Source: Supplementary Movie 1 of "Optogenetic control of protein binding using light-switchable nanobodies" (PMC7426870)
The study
The authors insert AsLOV2, a plant protein domain that changes shape in blue light, into exposed loops of nanobodies (small single-domain antibody fragments), and test whether light alters how the nanobodies bind their target proteins in cells and in vitro.

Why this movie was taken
It follows one design, LaM8-GG15, over repeated light cycles. LaM8 is a nanobody against mCherry; GG15 means that the LOV domain (here, according to the text, a shortened version) sits in Loop 1, away from the target-binding loops. HEK293T cells express this nanobody fused to the infrared fluorescent protein iRFP, the only signal shown (greyscale), plus mCherry-CAAX, the target anchored at the membrane, which is not shown. Brightness reports where the nanobody is. One frame every 20 s for about 30 min; 450 nm blue LED light is switched on and off, and a blue box at lower left marks when it is on. Timer mm:ss; scale bar 10 µm.

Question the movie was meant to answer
Does the distribution of the nanobody between cytosol and membrane depend on blue light, and if so, in which direction, how fast and how repeatably?

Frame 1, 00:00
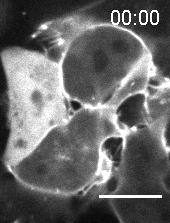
The nanobody is sitting mostly at the plasma membrane, which is the dark-state baseline, since no blue box is shown. In these HEK293T cells, LaM8-GG15-iRFP has no membrane anchor of its own. Its location depends on binding mCherry-CAAX, whose lipidated tail holds it at the inner face of the membrane, so bound nanobody outlines the cell and free nanobody fills the interior. In AsLOV2 generally, blue light forms a flavin-cysteine bond and loosens the terminal helices, and the domain relaxes in darkness over tens of seconds to minutes. The experiment asks whether that change, made in Loop 1, reaches the distant binding surface and shifts the balance either way.

In the rounded cell and its lower neighbour, iRFP marks a sharp rim around a much dimmer interior, so the dark nanobody evidently binds its target. Cell contacts are especially bright, probably because two membranes abut there, and internal spots may be endomembranes carrying the anchor. The remaining interior signal shows that some nanobody is not at the surface. The left-hand cell is filled with iRFP and has little distinct rim of its own, probably because its nanobody outnumbers the available mCherry-CAAX. One frame cannot show exchange or light dependence.

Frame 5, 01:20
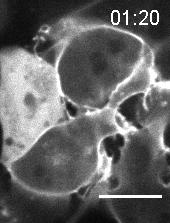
The nanobody holds its dark-state balance: no blue box has appeared, and iRFP still outlines the rounded cell and its lower neighbour around dim interiors, while the left-hand cell stays filled. With no progressive shift over 80 s, the bound and free pools appear to be at or near steady state. Individual nanobodies may still be exchanging, which this view cannot resolve. The infrared excitation used for iRFP should lie outside the flavin's absorption, so imaging itself probably leaves LOV dark, consistent with this stability.

The cells are nevertheless alive and moving. Thin protrusions beside the rounded cell bend and curl, others reshape within the gaps between cells, and the left-hand cell shifts outward. Actin remodelling probably drives these changes. The moving membranes stay bright, so the nanobody travels with its anchored target. Local brightening where membranes fold or overlap therefore need not mean more binding; a light response should instead change rim and interior in opposite directions within the same cell.

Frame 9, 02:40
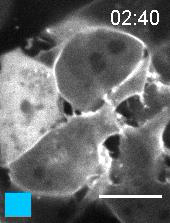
Blue light drives LaM8-GG15 off the membrane into the cytosol within one frame interval, so the lit state probably binds mCherry more weakly. In the first lit frame, 01:40, the cytosol of the rounded cell is already about half as bright again as at 01:20, and that of the lower neighbour about a third brighter; neither rises further by 02:40. Free rims lose contrast, mainly because the cytosol beside them brightens. Brighter imaging cannot explain this, because the left-hand cell stays level and the nuclei lag behind the cytosol of the same cells.

That lag reveals the nucleus as a slower compartment. At 01:40 a darker zone surrounds the two dark bodies of the rounded cell, and a similar zone fills one end of the lower neighbour; these are nuclei, with the dark bodies probably nucleoli. By 02:40 both zones are only starting to fill. In other work, passive passage through nuclear pores becomes slow near 40-60 kDa [PMC9437005], and this fusion is probably around that size. LOV activation in Loop 1 probably strains the nanobody fold and disturbs its distant binding surface, although steric hindrance is also possible. Release is partial, since rims and contacts remain labelled, and its reversal is untested.

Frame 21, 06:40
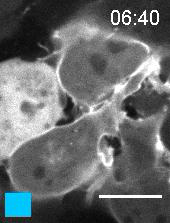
Released LaM8-GG15 keeps seeping into the nuclei while the cytosolic level holds. The cytosol stepped up as soon as the light came on and has since stayed nearly level, but iRFP around the nucleoli of the rounded cell is only about halfway up its rise near 04:00 and levels off towards 06:40; the lower neighbour's nucleus follows, rather faster. The nuclear outlines fade from about 04:00 as the two compartments even out, while the nucleoli, which exclude the nanobody, gain contrast. Membrane release is therefore fast and nuclear entry slow, probably limited by passage through the pores. The steady cytosol suggests a new balance in which lit nanobody still binds mCherry weakly, or in which LOV domains in the dark state and abundant anchor keep the rim labelled. Sustained light produces no visible return to the membrane.

The cells meanwhile remodel their contacts. Between the rounded cell and its lower neighbour, one bright seam separates into two labelled lines around a narrow gap from about 05:20, supporting the idea that abutting membranes made contacts bright. The wedge between cells brightens at its outer tip while other rims do not, so membrane is probably piling up there rather than nanobody rebinding. Reversibility remains untested until the light goes off.

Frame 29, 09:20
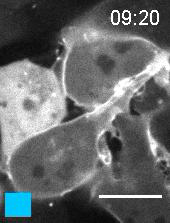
LaM8-GG15 stays in its partly released state, now nearly eight minutes into continuous blue light. The interiors of the rounded cell and its lower neighbour remain raised, with rims still thin but distinct and no clear drift either way. Binding and release therefore appear balanced, with no sign that the nanobody gradually readapts to light or that its residual membrane pool slowly drains. LOV domains are probably re-excited as they decay, keeping the lit fraction steady.

The clearest changes come from the cells themselves. The gap between the rounded cell and its lower neighbour closes again, and by 09:00 their labelled edges form one nearly continuous bright seam. Along the adjoining wedge, membrane gathers into a folded, partly looped patch around 08:00, then a thicker band. Actin-driven ruffling or contact re-formation could produce this. Because free rims and interiors do not change with it, this brightening probably reflects stacked membrane, not nanobody rebinding. Reversal in darkness is still untested.

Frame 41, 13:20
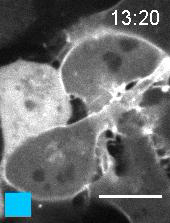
LaM8-GG15 remains in its partly released state, now about twelve minutes into unbroken blue light. The rounded cell and its lower neighbour keep raised interiors, and their free rims stay thin but distinct, with no consistent drift in either. The lit balance therefore survives prolonged illumination, although the reason for the residual membrane pool is still open.

The cells keep rebuilding their contacts. Along the seam, the thick membrane band becomes jagged from about 11:20, and bright spikes point into the rounded cell. A small dark slit beside it widens by 13:20, so the apposed membranes are probably separating locally while staying tethered at points. Thin strands cross the space between the three cells around 11:20-12:40, then largely disappear as it opens; they could be retraction fibres or filopodia. By 13:20 the rounded cell's lower margin is blurred and streaked, possibly because a thin sheet overlaps its neighbour. These bright folds follow membrane geometry, so they are poor evidence of rebinding. Recovery in darkness remains untested.

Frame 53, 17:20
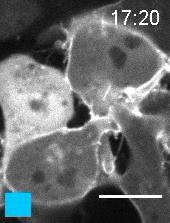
LaM8-GG15 stays in its partly released state after nearly sixteen minutes of continuous blue light. The rounded cell and its lower neighbour keep raised interiors with thin, distinct rims, so even substantial shape change leaves the lit balance between bound and free nanobody visibly intact.

The rounded cell pushes a blunt lobe from its lower margin toward its neighbour by 14:40, and the lobe's edge then becomes part of a remodelled, angular junction. Actin-driven protrusion or pressure-driven bulging could do this. Meanwhile, the jagged membrane band draws back into a compact bright mass toward the adjoining wedge. The slit that had seemed to be opening splits in two by 14:00, then shrinks, so that separation was transient. From about 16:00, fine branched protrusions extend from the rounded cell's outer flank into free space, probably filopodia or small ruffles. The bright folds again track membrane gathering; reversal in darkness remains untested.

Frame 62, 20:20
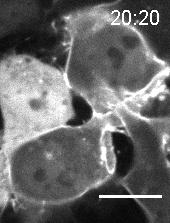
LaM8-GG15 returns to the membrane once the light goes off, so its release is reversible. The last lit frame is 18:40; by 19:00, the first dark frame, the cytosol of the rounded cell and its lower neighbour has already begun to dim. It falls halfway to baseline in roughly 30-40 s and is nearly back at its starting level by 20:00-20:20, while free rims regain contrast against it. The left-hand cell stays level, so this is not bleaching.

The nuclei lag again. By 20:20 they have given up only about a third of their extra iRFP, and from about 19:40 the cytosol looks darker than the nucleus, the reverse of the gradient at light onset. Recapture by mCherry-CAAX thus empties the cytosol first, and nuclear nanobody then leaks out to refill it. In darkness the flavin-cysteine bond probably breaks and the LOV helices re-dock, restoring the binding surface; purified AsLOV2 recovers with a time constant near 55 s [PMC3867380], so LOV relaxation is a plausible limiting step. About 17 minutes of light left the switch functional.

Strands crossing the gap beside the lower neighbour at 18:40 are largely gone by 20:00, probably retracted. The central junction draws into a sharp crossing, where rebinding and membrane gathering cannot be separated.

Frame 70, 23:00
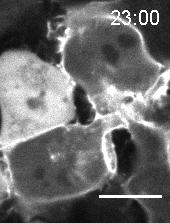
The nuclei now give up their extra LaM8-GG15, completing most of the recovery in darkness. The cytosol was already at its dark level by 20:20, but iRFP around the nucleoli of the rounded cell and its lower neighbour keeps falling, and most of the nuclear excess drains between 20:20 and about 22:20-23:00. The gradient between darker cytosol and brighter nucleus then fades. Nanobody leaving the nucleus is probably recaptured at once by mCherry-CAAX, since the cytosol does not build up meanwhile. This slow phase matches the slow filling in light, so it probably reflects passage through nuclear pores rather than slow LOV relaxation. The nucleoli stay visible, so some nanobody remains in the nucleus. No blue box returns, and the left-hand cell stays filled.

The cells meanwhile remodel strongly. The rounded cell's outer flank builds a denser tuft of curling protrusions from about 21:20, probably actin-based filopodia or ruffles. At the central junction, membrane thickens into a bright mass around a small dark pocket by 22:40. In the lower neighbour, a faint arc at 22:00 becomes a ring by 22:40, then a diffuse patch; it could be a surface ruffle or macropinocytic cup. These local features probably reflect folded membrane more than extra binding.

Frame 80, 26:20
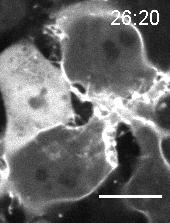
LaM8-GG15 stays membrane-bound in continued darkness: no blue box appears, and the rounded cell and its lower neighbour keep crisp rims. Their interiors change little, in the nucleus as well as the cytosol, so recapture is essentially at its dark-state plateau about seven and a half minutes after the light went off. The rounded cell's nucleolus-like bodies still stand out, so some nanobody remains free. One recovery cannot establish repeatability; that needs another light pulse.

The cells continue remodelling. The left-hand cell narrows and its outer edge draws inward, probably through contraction or weakened adhesion, yet it stays filled. Strands repeatedly bridge the gap beside the lower neighbour, and a round loop at 25:20 is gone by 25:40, perhaps a curled protrusion or small bleb. The neighbour's looped edge thickens into a beaded band by 26:20, probably stacked folds. By then a bright strand also divides the gap between the three cells. The diffuse patch inside the lower neighbour faded by about 24:40, fitting a transient ruffle or cup.

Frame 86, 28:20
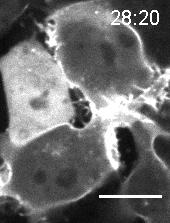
LaM8-GG15 holds its dark-state plateau about nine minutes after the light went off. No blue box appears, the rims of the rounded cell and its lower neighbour stay distinct, and their interiors show no sustained rise or fall. The remaining interior signal therefore looks like a standing free pool rather than unfinished LOV recovery, although its cause is unresolved. Repeatability still awaits a second pulse.

The cells continue to rearrange. The left-hand cell draws in its lower end, which becomes blunt by 28:00-28:20, probably by detaching and contracting. The rounded cell closes against its upper side, while the bright bridge dividing the gap below shifts aside by about 27:40; one pocket remains, crossed by fine strands that are probably filopodia or retraction fibres. At the central junction, separate folds merge into a broad bright mass, and the lower neighbour's beaded band becomes more continuous. With free rims and interiors steady, this probably reflects membrane packing or overlap, not stronger binding.

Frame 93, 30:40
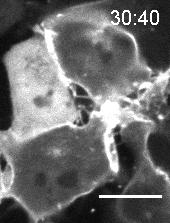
LaM8-GG15 keeps its dark-state balance nearly twelve minutes after the light went off. No blue box appears and free rims stay labelled. The lower neighbour's interior stays level, but the rounded cell's brightens by roughly a sixth, mostly between 28:20 and 29:40. This is probably not release: it occurs in darkness and in only one of the two responding cells. It is patchy, and the larger dark body blurs and brightens too, as expected if the nucleus is leaving the focal plane beneath membrane or a surface fold. By 30:20-30:40 a bright diffuse patch, possibly such a fold or endomembrane, lies beside the dark bodies. One release and one recapture are documented, and repeatability is still untested.

The left-hand cell and the rounded cell seal the cleft between them: the rounded cell's ragged tuft flattens against its neighbour from about 29:20 and forms a continuous bright band by 30:00. This again fits apposed or folded membranes rather than tighter binding. The central folds compact into a rounder mass, while the lower neighbour's beaded band thins into two bright lines around a dimmer core, probably a flattened fold. The cell opposite spreads into the adjacent gap, narrowing its upper part.

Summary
LaM8-GG15-iRFP has no membrane anchor of its own, so its position reports how well it binds mCherry-CAAX. In darkness (00:00-01:20) it outlined the rounded cell and its lower neighbour around dim interiors. In the first lit frame, 01:40, the cytosol of both cells stepped up and then held; their nuclei filled over the next few minutes, levelling off by about 06:40. The probable cause of release is strain passing from the LOV domain in Loop 1 to the distant binding surface. The partly released state lasted through about 17 minutes of light. After the last lit frame, 18:40, the cytosol fell back by 20:00-20:20, while the nuclei drained mostly by 22:20-23:00. The dark state then held, apart from a late brightening in the rounded cell that probably reflects a change of focus or an overlying fold. The left-hand cell stayed filled throughout, probably because its nanobody outnumbers its anchor. Meanwhile the cells protruded, retracted and rebuilt contacts, gathering membrane into bright folds that need not report binding.

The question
Yes, the distribution depends on blue light. Light moves nanobody from membrane to cytosol, and darkness returns it, so this design loses binding when lit. The direction is clear from 01:20 against 01:40 and from 18:40 against 20:20; the evidence is chiefly the cytosol and its contrast with the rim, since rim brightness itself changes little. A gain or bleaching effect is unlikely, because the left-hand cell stays level and cytosol and nucleus move at different speeds. Cytosolic release is complete within one 20 s interval, so its rate is only bounded. Cytosolic recapture is half done in about 30-40 s, a timescale compatible with AsLOV2 dark recovery (time constant about 55 s when purified [PMC3867380]). Repeatability is not shown: there is one light period and one recovery, with no second pulse by 30:40. In the paper's companion movie of LaM8-AK74, light moves nanobody the opposite way, again changing the cytosol first and the nucleus later, so the direction belongs to the design and not to illumination. The mCherry-CAAX signal and a light-insensitive nanobody are absent here.

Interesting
1. Release and recapture both look incomplete: rims persist at 06:40 and 17:20, and interiors keep signal at 23:00 and 26:20. Residual lit-state affinity, dark LOV domains or target abundance could explain this. The observation is fairly secure, the cause is not. Vary light dose, measure mCherry:iRFP ratios per cell, and compare lit- and dark-locked LOV mutants.

2. The nucleus behaves as a slow side reservoir. At 01:40 it is darker than the cytosol around it; from about 19:40 it is brighter. It fills and drains over minutes in both cells, so a whole-interior average would underestimate switch speed. The lag is well supported; slow pore passage, expected near 40-60 kDa [PMC9437005], is the likely but untested cause. Add a DNA marker, and compare with a version carrying a nuclear export signal.

3. The lower neighbour's internal patches stay labelled in light and darkness. They may be endomembranes carrying mCherry-CAAX, or nanobody retained without its target. Confidence is low to moderate. Image mCherry with Golgi and endosome markers, and repeat without mCherry-CAAX.

